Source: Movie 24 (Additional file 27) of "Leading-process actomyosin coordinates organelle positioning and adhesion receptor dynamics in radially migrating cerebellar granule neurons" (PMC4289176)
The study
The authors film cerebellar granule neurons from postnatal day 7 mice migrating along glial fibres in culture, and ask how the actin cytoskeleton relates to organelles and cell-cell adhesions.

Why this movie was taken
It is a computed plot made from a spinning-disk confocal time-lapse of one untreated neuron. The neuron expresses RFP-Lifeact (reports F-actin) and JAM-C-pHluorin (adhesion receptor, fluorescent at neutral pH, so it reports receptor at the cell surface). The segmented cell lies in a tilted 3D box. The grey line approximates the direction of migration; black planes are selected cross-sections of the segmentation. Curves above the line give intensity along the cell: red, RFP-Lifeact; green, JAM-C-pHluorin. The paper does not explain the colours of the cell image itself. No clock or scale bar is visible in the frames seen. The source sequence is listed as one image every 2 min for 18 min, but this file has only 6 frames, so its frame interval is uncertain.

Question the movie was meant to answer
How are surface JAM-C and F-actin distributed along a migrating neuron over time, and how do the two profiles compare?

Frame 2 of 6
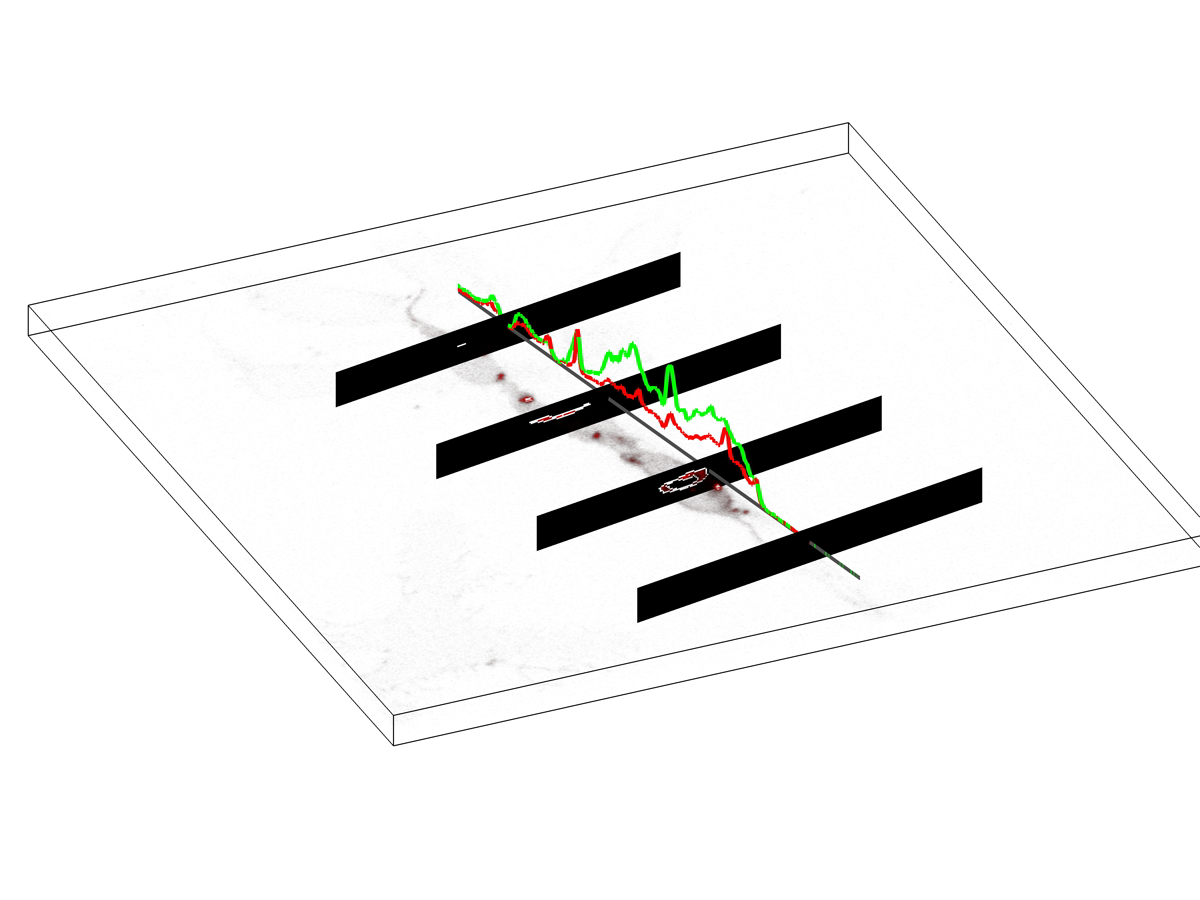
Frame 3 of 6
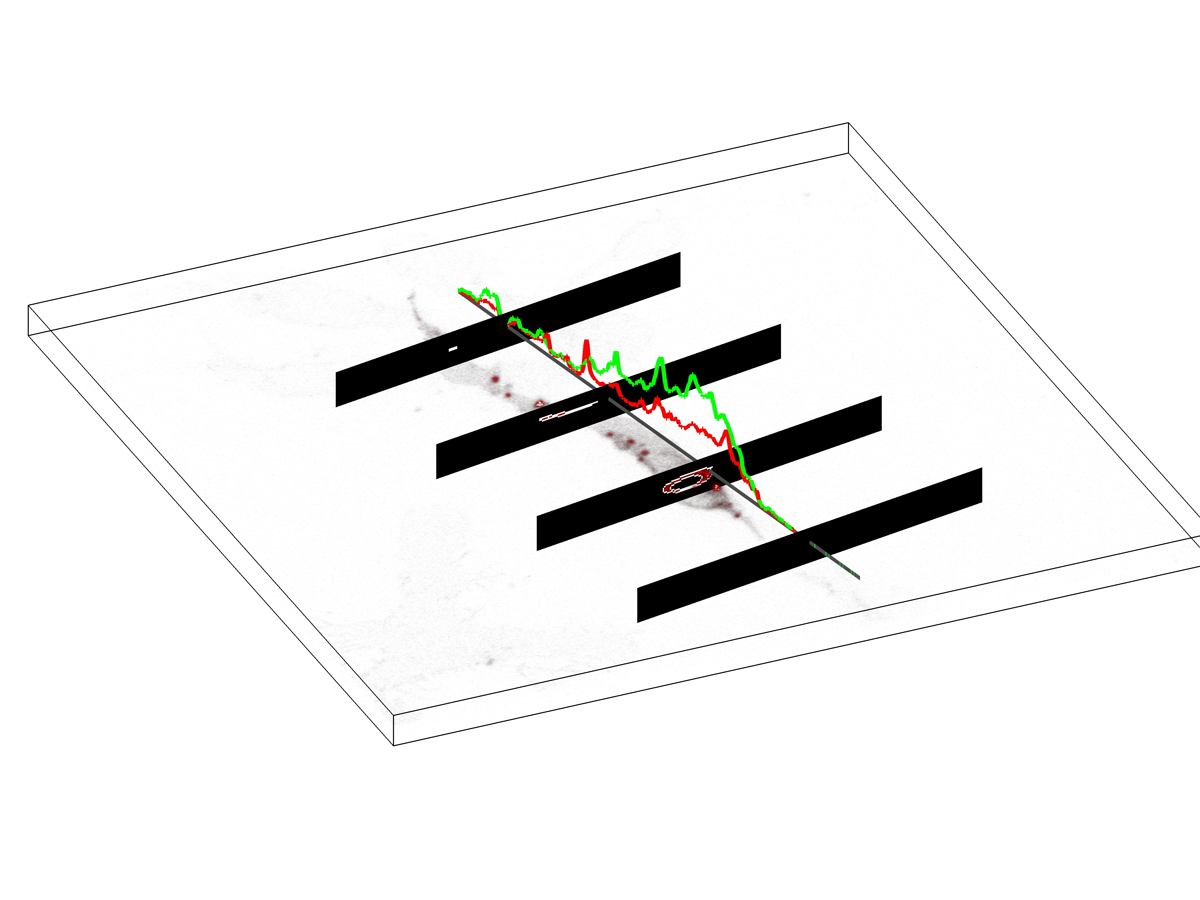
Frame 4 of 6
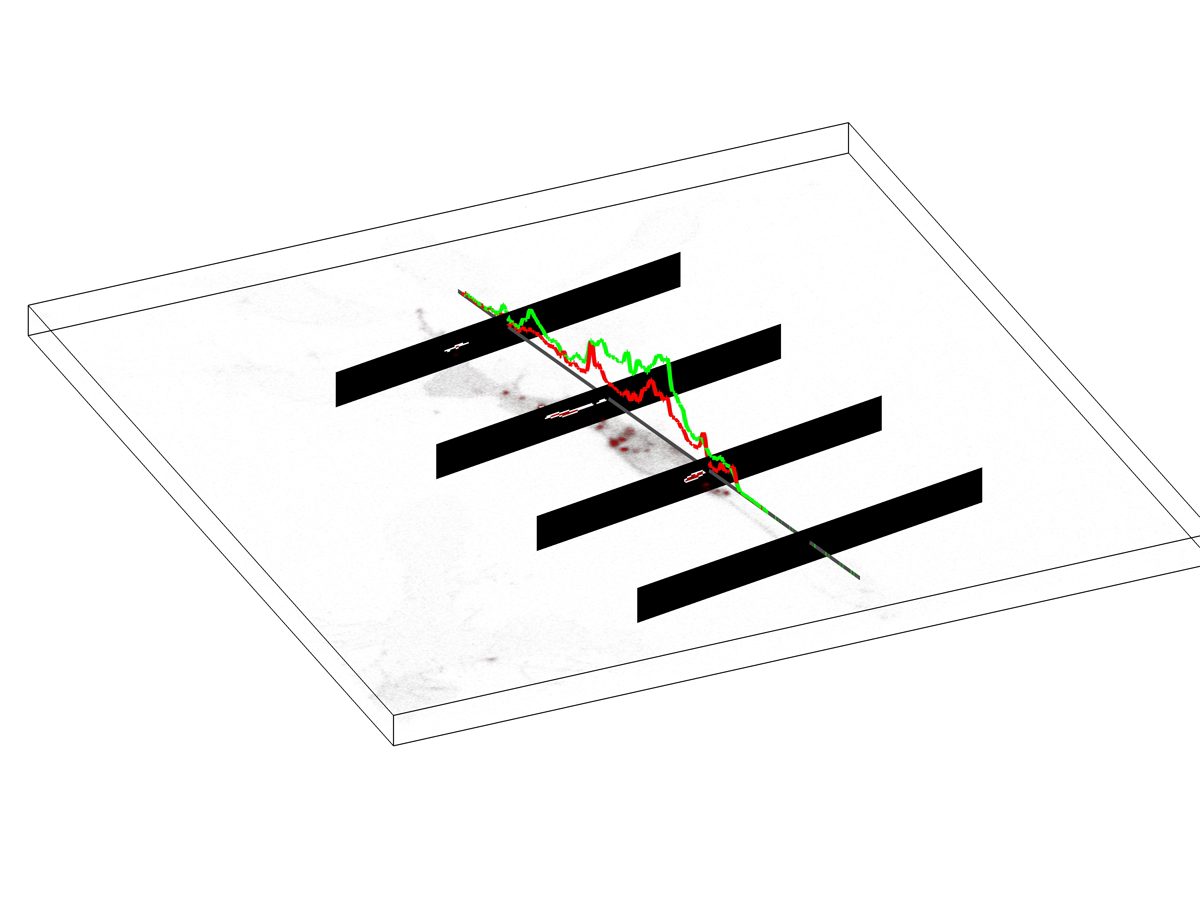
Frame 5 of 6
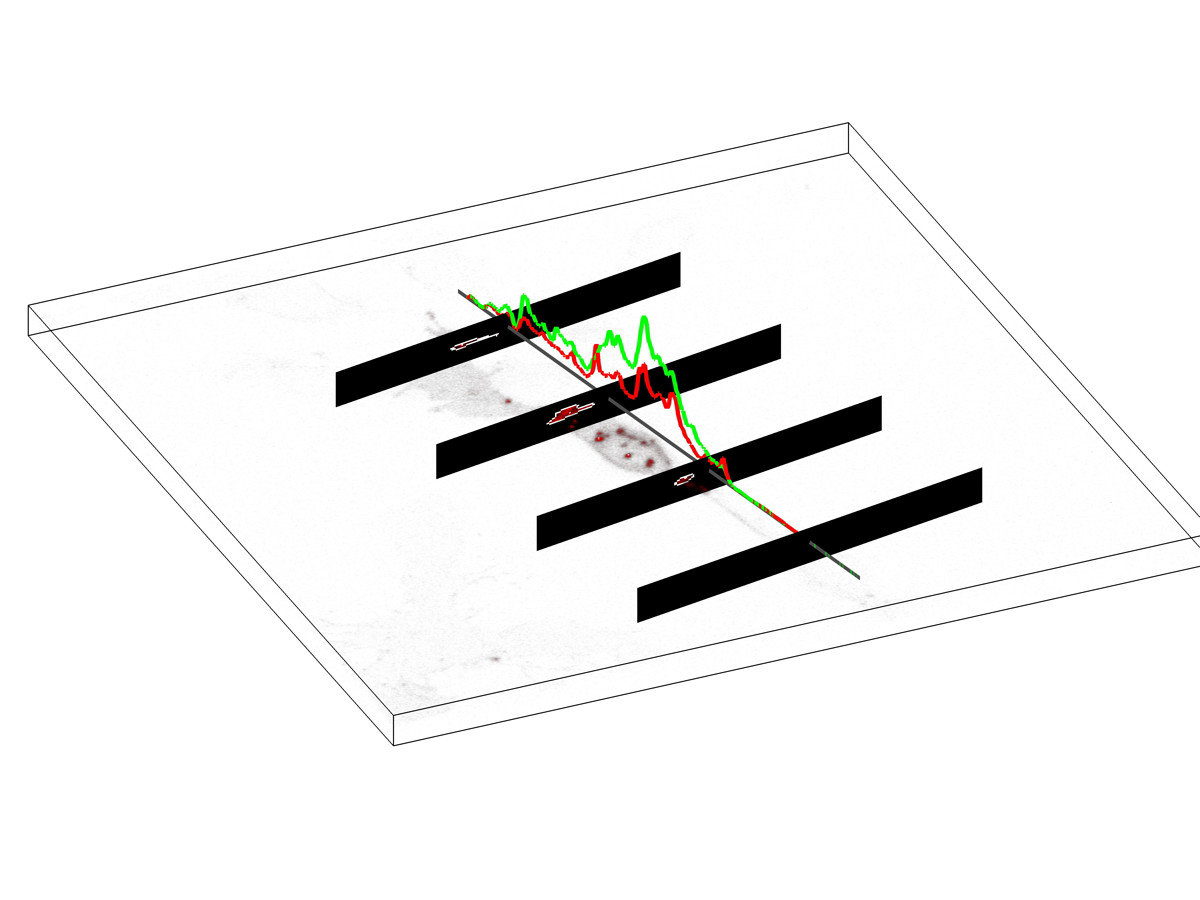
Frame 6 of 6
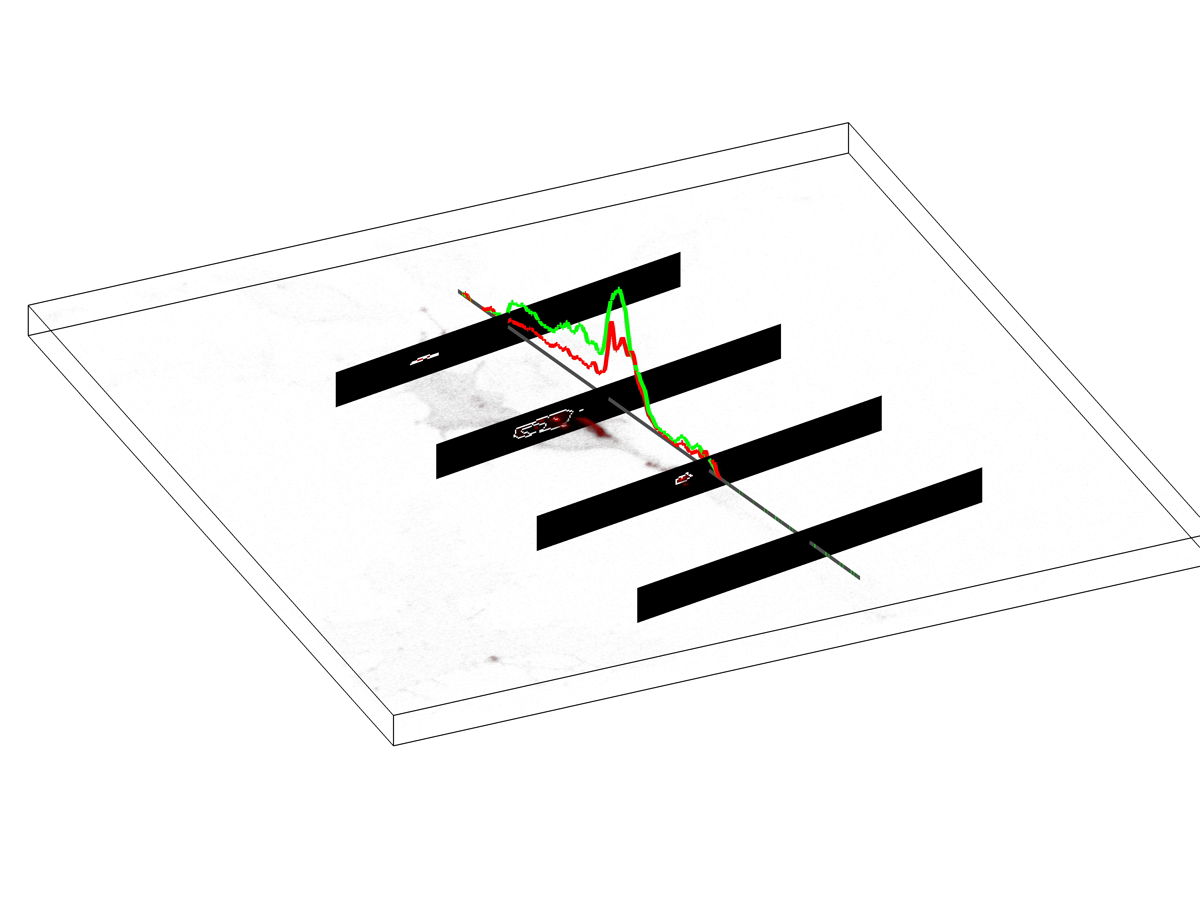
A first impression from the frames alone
The cell body overtakes a nearly place-holding group of puncta, which goes from ahead of the main soma mass to an elongated streak behind it. Seen: puncta line the widened neck in frame 3, cluster in the soma's front in frame 4 and spread through the cell body in frame 5. They stay on about the same stretch of path while the soma's rear closes up. In frame 6 they are replaced by a streak at and just behind a large hollow cross-section, where both curves peak. Known: in migrating granule neurons the nucleus and centrosome do not always move together, and the nucleus can pass the centrosome. Inference: the puncta could be substrate-held adhesions that the nucleus slides over and that are then compressed behind it, or a perinuclear organelle or vesicle group that the nucleus overtakes. The streak could also be a contractile actin cup formed behind the nucleus. Each reading implies different mechanics, and the background explains none of them.

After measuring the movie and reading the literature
Migrating neuron slides past its own adhesion spots
As this young neuron moves forward, one group of adhesion-receptor spots stays in roughly the same place while the cell body passes over it, and a bright streak is then seen at the back of the cell; the source paper already reports and pictures this behaviour.

First, what could not be tested. This movie has no glial or nuclear marker, the raw z-stack was unavailable, and no single spot could be followed into the final streak. Anchoring to glia, passage of the nucleus and continuity of spots into streak are therefore inference.

What is seen, in 1 group in 1 cell, is that spots ahead of a granule neuron's main cell mass keep their place while the cell body comes over them. I projected the tilted plot onto the migration line. The group's centre is at 0.501, 0.482 and 0.501 of the line in frames 3 to 5. In frame 6 there is an elongated blob at 0.397-0.461. The soma rear advances from about 0.77 to about 0.50. The group shifts by about 0.05 while the rear moves about 0.27, so the spots are nearly, not exactly, fixed. Black planes hide two stretches of the path.

By eye, the six frames match Fig. 8D, where spots and streak are in the JAM-C channel. That favours adhesion receptor over an organelle or an actin cup. It also makes the interval before the streak about 8 minutes, long enough for new signal to form.

The other movies give mixed support. In Movie 21, one plaque moves 5 px over 50 minutes while the soma's rear edge moves 83 px, so it goes from the front half of the soma to its rear edge. It is not left fully behind. Of 9 longer tracks in that cell, 4 stayed within 5 px, one of them while the soma had nearly stopped, and 5 moved forward by 11-22 px. In Movie 29, before blebbistatin, a rear plaque travelled with the soma. Movie 25 shows Cadm3 beads along the trailing process, but my soma segmentation failed there. Movie 28 was unreadable. So the behaviour is clear in 1 of 4 other cells, and not every adhesion stays put.

The source paper already makes the claim. It says that the soma slides past adhesions first located in the leading process, and that these coalesce in the trailing process before disassembly. It pictures this same cell and plots JAM-C's shift to the trailing process. Only the streak, at 48:28, falls after the plots end at 40:28. In a different migrating neuron, adhesion proteins were largely absent from the rear.

JAM-C recovers from bleaching with a half-time of 1.94 s, so a site may persist while its molecules exchange; that is also inference. The observation is real, the adhesion reading is the best supported, and it is not new.

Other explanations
1. Turnover: old puncta dissolve and a new JAM-C streak forms behind the soma between frames 5 and 6 (about 15%). For: gap of about 8 min, fast FRAP, rising group signal, no punctum tracked. Against: the streak lies next to the former group; Movie 21 follows one plaque for 10 intervals of 5 min.
2. Internal vesicle or organelle group overtaken by the nucleus (about 5%). For: puncta project over the soma interior in frame 5 and depth is unresolved. Against: pHluorin is dim in acidic compartments. Neutral internal pools are not excluded.
3. Actin cup as the main identity of the streak (about 1%). For: the Lifeact curve peaks there too. Against: the streak is mostly green in Fig. 8D. Actin may accompany it.
4. Active transport: rearward flow or dragging of receptors that happens to balance soma advance (about 4%). For: 5 of 9 Movie 21 tracks move. Against: no test here separates it from anchoring.
5. Display artefact: rejected for the passage, since Fig. 8D shows it without planes and curves.

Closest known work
Nearest: PMC4289176 (source, opened): same cell, same event, same conclusion. It does not measure the group's position, does not quantify after 40:28, and its text, as read, does not separate adhesions that stay from those carried forward. Nothing substantive is left as new.
PMC3062553 (passages read): migrating SVZa neurons; adhesion proteins largely absent from the rear and proposed to be weakened in the dilation; blocking dynamin shifts them rearward. Different cell and proteins, opposite normal distribution.
PMC7490296 (review, passages read): reduced adhesion at the cell body helps translocation; no place-holding puncta in those passages.
PMC12350915 (JAM-C review, passages read): JAM-C in granule neuron migration; no sliding in those passages.
PMC11469462 (search opening only; not opened): Pard3/JamC in germinal zone exit.

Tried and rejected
Reading the spots as actin or an organelle: not favoured, because Fig. 8D shows them in the JAM-C channel. Even frame spacing: rejected by the match to unevenly timed panels.
Soma centre by largest inscribed circle jumped in Movie 21 frame 5 and Movie 25 frame 6; Movie 21 was redone with soma edges and tracks. Soma edges failed in Movie 25, where the thick region covers nearly the whole image, so its tracks are not scored against the soma; one of its spots moved 29 px forward over frames 1-5. In Movie 29 the soma edges merge with plaques, so only the pre-drug rear plaque is used and later apparent 'behind' calls are ignored. Movie 28: target cell near the box edge and hidden.
Corrected from the first version: Movie 21's plaque passes behind the soma centre but ends at the soma's rear edge; Movie 25 is now suggestive only.

